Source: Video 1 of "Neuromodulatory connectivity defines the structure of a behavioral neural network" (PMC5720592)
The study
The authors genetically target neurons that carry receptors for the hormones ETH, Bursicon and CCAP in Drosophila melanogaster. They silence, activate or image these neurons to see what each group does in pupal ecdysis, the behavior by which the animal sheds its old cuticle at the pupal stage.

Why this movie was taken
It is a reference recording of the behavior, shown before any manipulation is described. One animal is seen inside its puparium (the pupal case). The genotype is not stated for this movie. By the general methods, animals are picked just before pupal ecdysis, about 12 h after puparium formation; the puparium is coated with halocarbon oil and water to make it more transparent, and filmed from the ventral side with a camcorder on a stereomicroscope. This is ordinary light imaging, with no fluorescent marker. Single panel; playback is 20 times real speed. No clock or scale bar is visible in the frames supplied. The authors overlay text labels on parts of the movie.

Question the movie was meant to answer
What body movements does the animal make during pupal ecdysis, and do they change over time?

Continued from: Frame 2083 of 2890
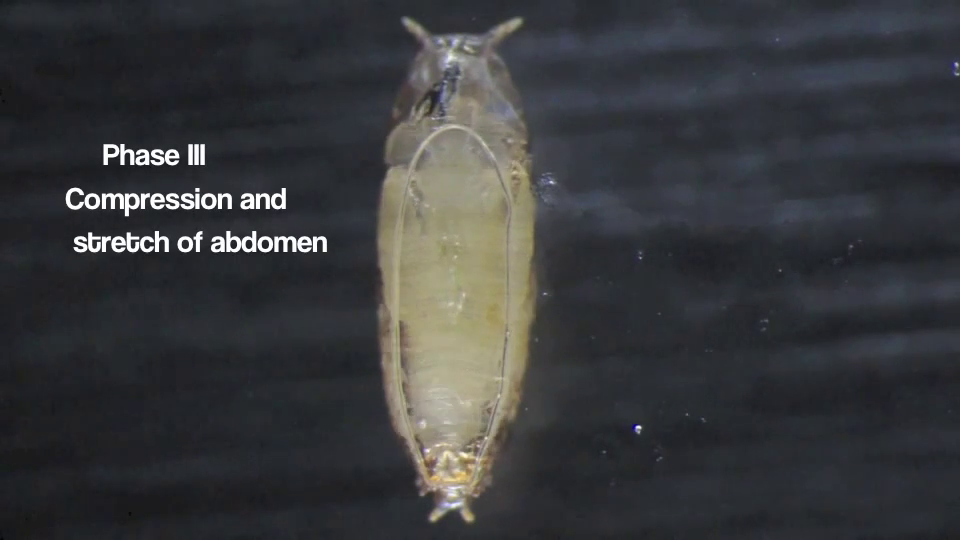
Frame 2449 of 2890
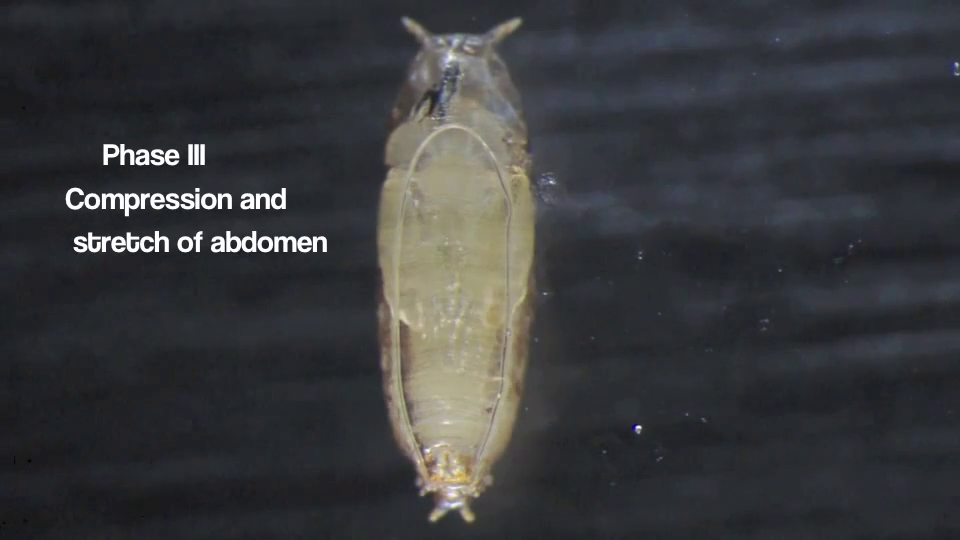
The abdomen continues its repeated changes in width in Phase III and ends in a slim, nearly symmetrical posture. The hind body alternately fills the case and narrows until dark spaces lie behind both wing pads, and the two flanks still change largely together. This strengthens the compression–stretch reading: left and right segmental muscles probably shorten together, then relax as blood is redistributed. The larger space stays on the same flank without a clear full exchange, so large swings have weakened.

The thorax does not simply move forward again after its earlier backward jerk. It slips back abruptly more than once, each time with only a partial return, and ends farther back than it began. Fluid or tissue being pushed between abdomen and thorax fits the reversible part; the lasting part suggests the animal is compacting toward the rear.

Both pad tips stand out at times as curved edges, and the parallel rows between them, probably legs, can be followed farther back when the abdomen draws away beneath them. Pads and legs lie slightly farther back at the end, but they have moved with the thorax, so true lengthening cannot be read from their position. In other work, legs do lengthen during this phase (PMC8331185).

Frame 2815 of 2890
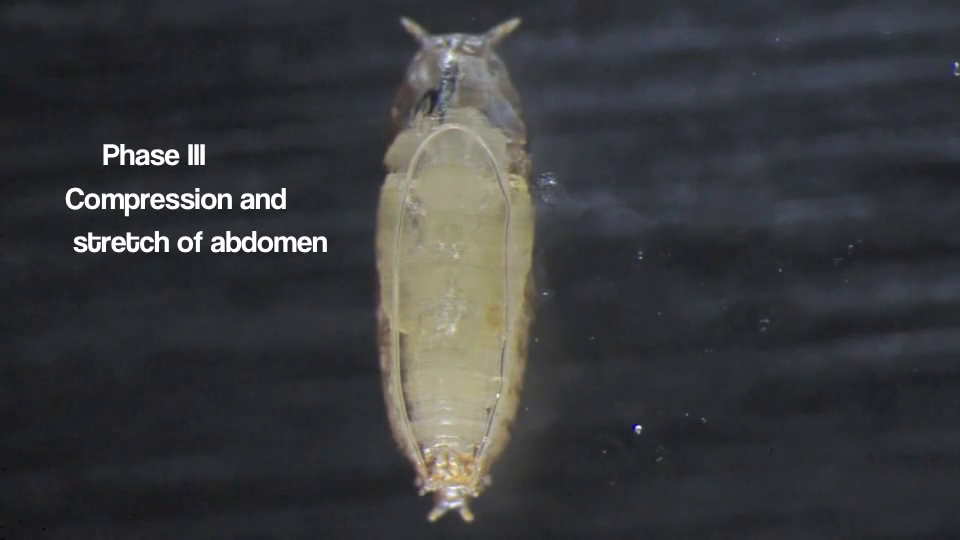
The abdomen keeps up the compression–stretch movements of Phase III, now with little lasting change in body form. Strong contractions recur, at roughly 80–115 frame intervals, or about one minute if playback is 30 frames per second. In each, the thorax slips back abruptly and then partly recovers, while the abdomen draws away from the wing pads so that the pad tips and leg rows can stand out sharply. It then presses up against them again. Weaker changes in width fall between, so the quieter moments are intervals rather than declining effort. Left and right segmental muscles are probably still contracting together, moving blood back and forth under the appendages. In other work, late Phase III also alternates larger and smaller blocks of muscle activity separated by pauses (PMC8331185).

The space beside the hind body stays mainly on the same flank and never clearly switches sides, which further supports the fading of large swings.

The leg rows shorten and blur whenever the pads flatten, so much of their apparent reach depends on how the abdomen lies beneath them. The pads and legs drift slightly backward with the thorax, and the cast mouthparts hold their position. Head eversion is complete; any remaining lengthening of the appendages is too small to separate from this shift.

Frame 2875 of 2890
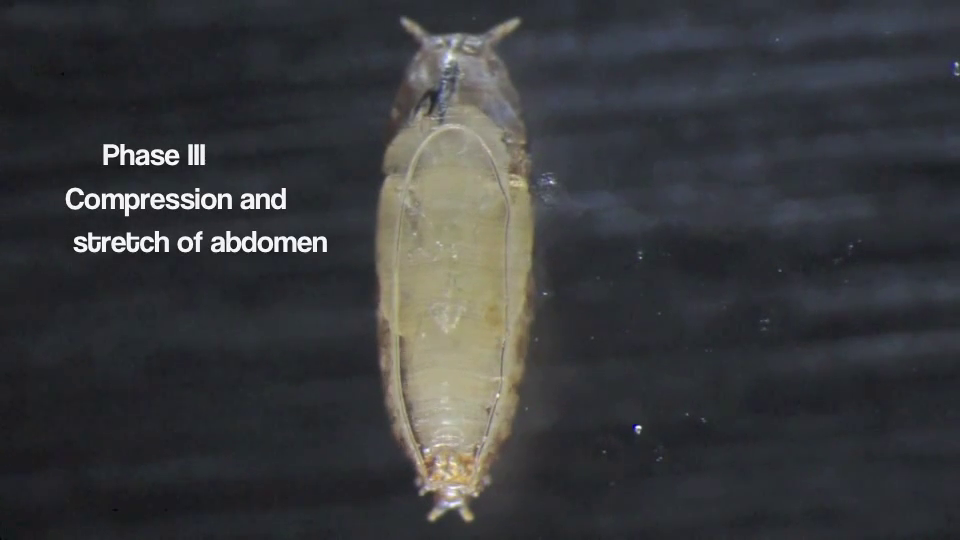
The abdomen completes one more compression–stretch cycle, clear from start to finish. It begins pressed up under the wing pads, then quickly draws away, so both pad tips and the leg rows stand out together and the space beside one hind flank widens. It then settles back more slowly, until the pads lie flat again and the leg rows shorten and blur. Left and right segmental muscles probably contract together to pull the body wall from the pads, and blood then refills the space as they relax. Pressure moving the other way could look similar.

Both pads lift together, and the larger flank space does not switch sides, so large swings remain absent; weaker left–right differences in contraction could still be present.

The pads, legs and cast mouthparts end where they began. The motor program is therefore still running after the visible change in body form is largely complete, and the movie does not show when it stops.

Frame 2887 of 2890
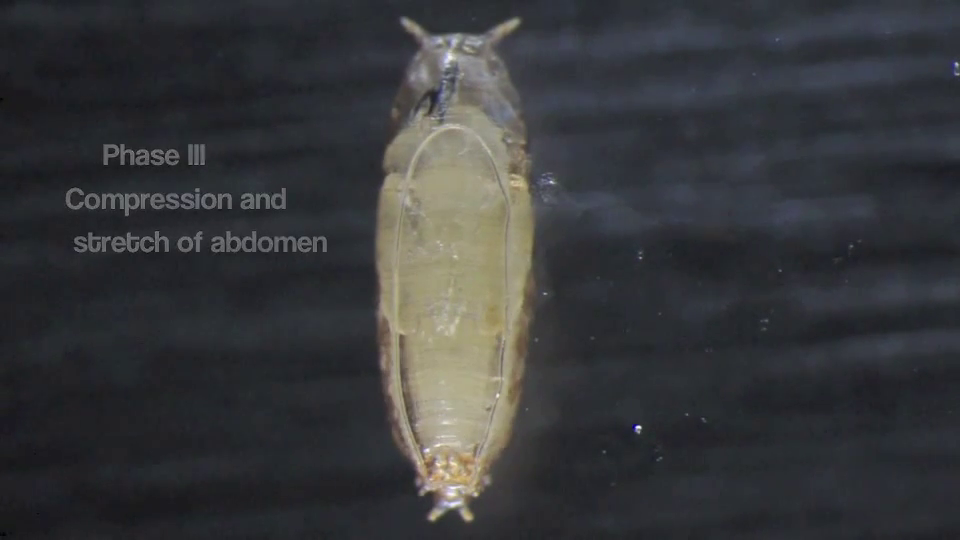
The abdomen is probably just starting another compression–stretch movement, drawing slightly away from the wing pads as the movie ends. Over these few seconds of real time, the pads' hind edges and the leg rows between them become a little clearer, the space along one hind flank deepens slightly, and the wrinkles ahead of the tail spread more evenly. Segmental muscles contracting on both sides could do this. The change is small and unfinished, so a minor shift in posture is also possible.

The cast mouthparts, head region and appendages do not move, so the everted form is being held. The fading Phase III label marks the end of the clip, not a visible stop in the behavior. Across the recording, the animal goes from lifting and rolling, through swinging with probable head eversion, to these more symmetrical movements. That sequence is the baseline for testing the hormone-responsive neurons; the movie itself shows only their motor output.

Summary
The pupa changes form inside a fixed puparium by contracting body-wall muscles against blood and, probably, gas. In other work, ETH starts this program through receptor-bearing neurons, with CCAP and Bursicon neurons acting downstream; the movie shows only the motor output. Real times below assume 30 frames per second playback, which is not stated (about 32 minutes in total); the resulting phase lengths agree with the roughly 10 minutes each reported for pre-ecdysis and swinging (PMC4581697).

In Phase I (by frame 13 to about 775, up to 9 min), the abdomen pulled from the rear of the case as the dark mid-body gas bubble faded, then lifted first one flank and later the other. From about frame 510 space opened at the front as the body settled back. Rapid swings began at about 780, and the head everted between frames 826 and 831, about half a minute later. Swings then slowed, continued to about frame 1700 (19 min), and gave way to mainly two-sided changes in width, with the everted form held to the end.

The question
The movie clearly shows that the movements change over time, but only partly how each is produced. The abdomen lifts and tilts in Phase I (one-sided lifts at 346–366 and 451–461), swings with exchanges of side in Phase II, and compresses and stretches in Phase III. The bend changes sides about every 10 frames (7 s) up to eversion, about every 50 frames (half a minute) after frame 1050, and every 15–20 frames just before Phase III (1641–1691). The hind flanks are nearly independent or opposed in Phase II but move largely together in Phase III (correlation about 0.1 against 0.4–0.5). The switch into swinging is abrupt (775–787). The switch out is gradual: brief side exchanges recur at about 1861 and 2081. True rolling is hard to separate from lifting from this view. The phase names are the authors', and this is one animal, so variability is unknown.

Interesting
1. The bubble fades as the rear space opens (13–247), and clear space reaches the front in Phase I (about 510–700), before any swinging. Gas may therefore make room for the head before the swings supply pressure. In the paper's pupa with Rk-expressing neurons silenced, the bubble stays in place and no behavior follows, which fits but does not prove this. Moderately sure. Imaging gas by X-ray, or removing it, then scoring eversion would test it.

2. Swings slow about fivefold after the head everts. Lower pressure and load once the head is out, sensory feedback, or changing hormone action on the circuit could each do this. Slowing is known (PMC8331185), its cause less so. Sure of the change, low confidence in cause. Blocking eversion mechanically while timing swings would separate load from a timed central program.

3. In Phase III the thorax slips backward in abrupt steps with partial returns (2066, 2231, 2491, 2606 and others). From about 1550 to 2750 the leg tips and a mark on the ventral thorax move back by about the same amount, near 5% of case length, so most of the apparent reach is body displacement. Other work does find leg lengthening in this phase (PMC8331185). Moderate confidence. Measuring legs from their bases in side view, with and without Phase III silenced, would settle it.

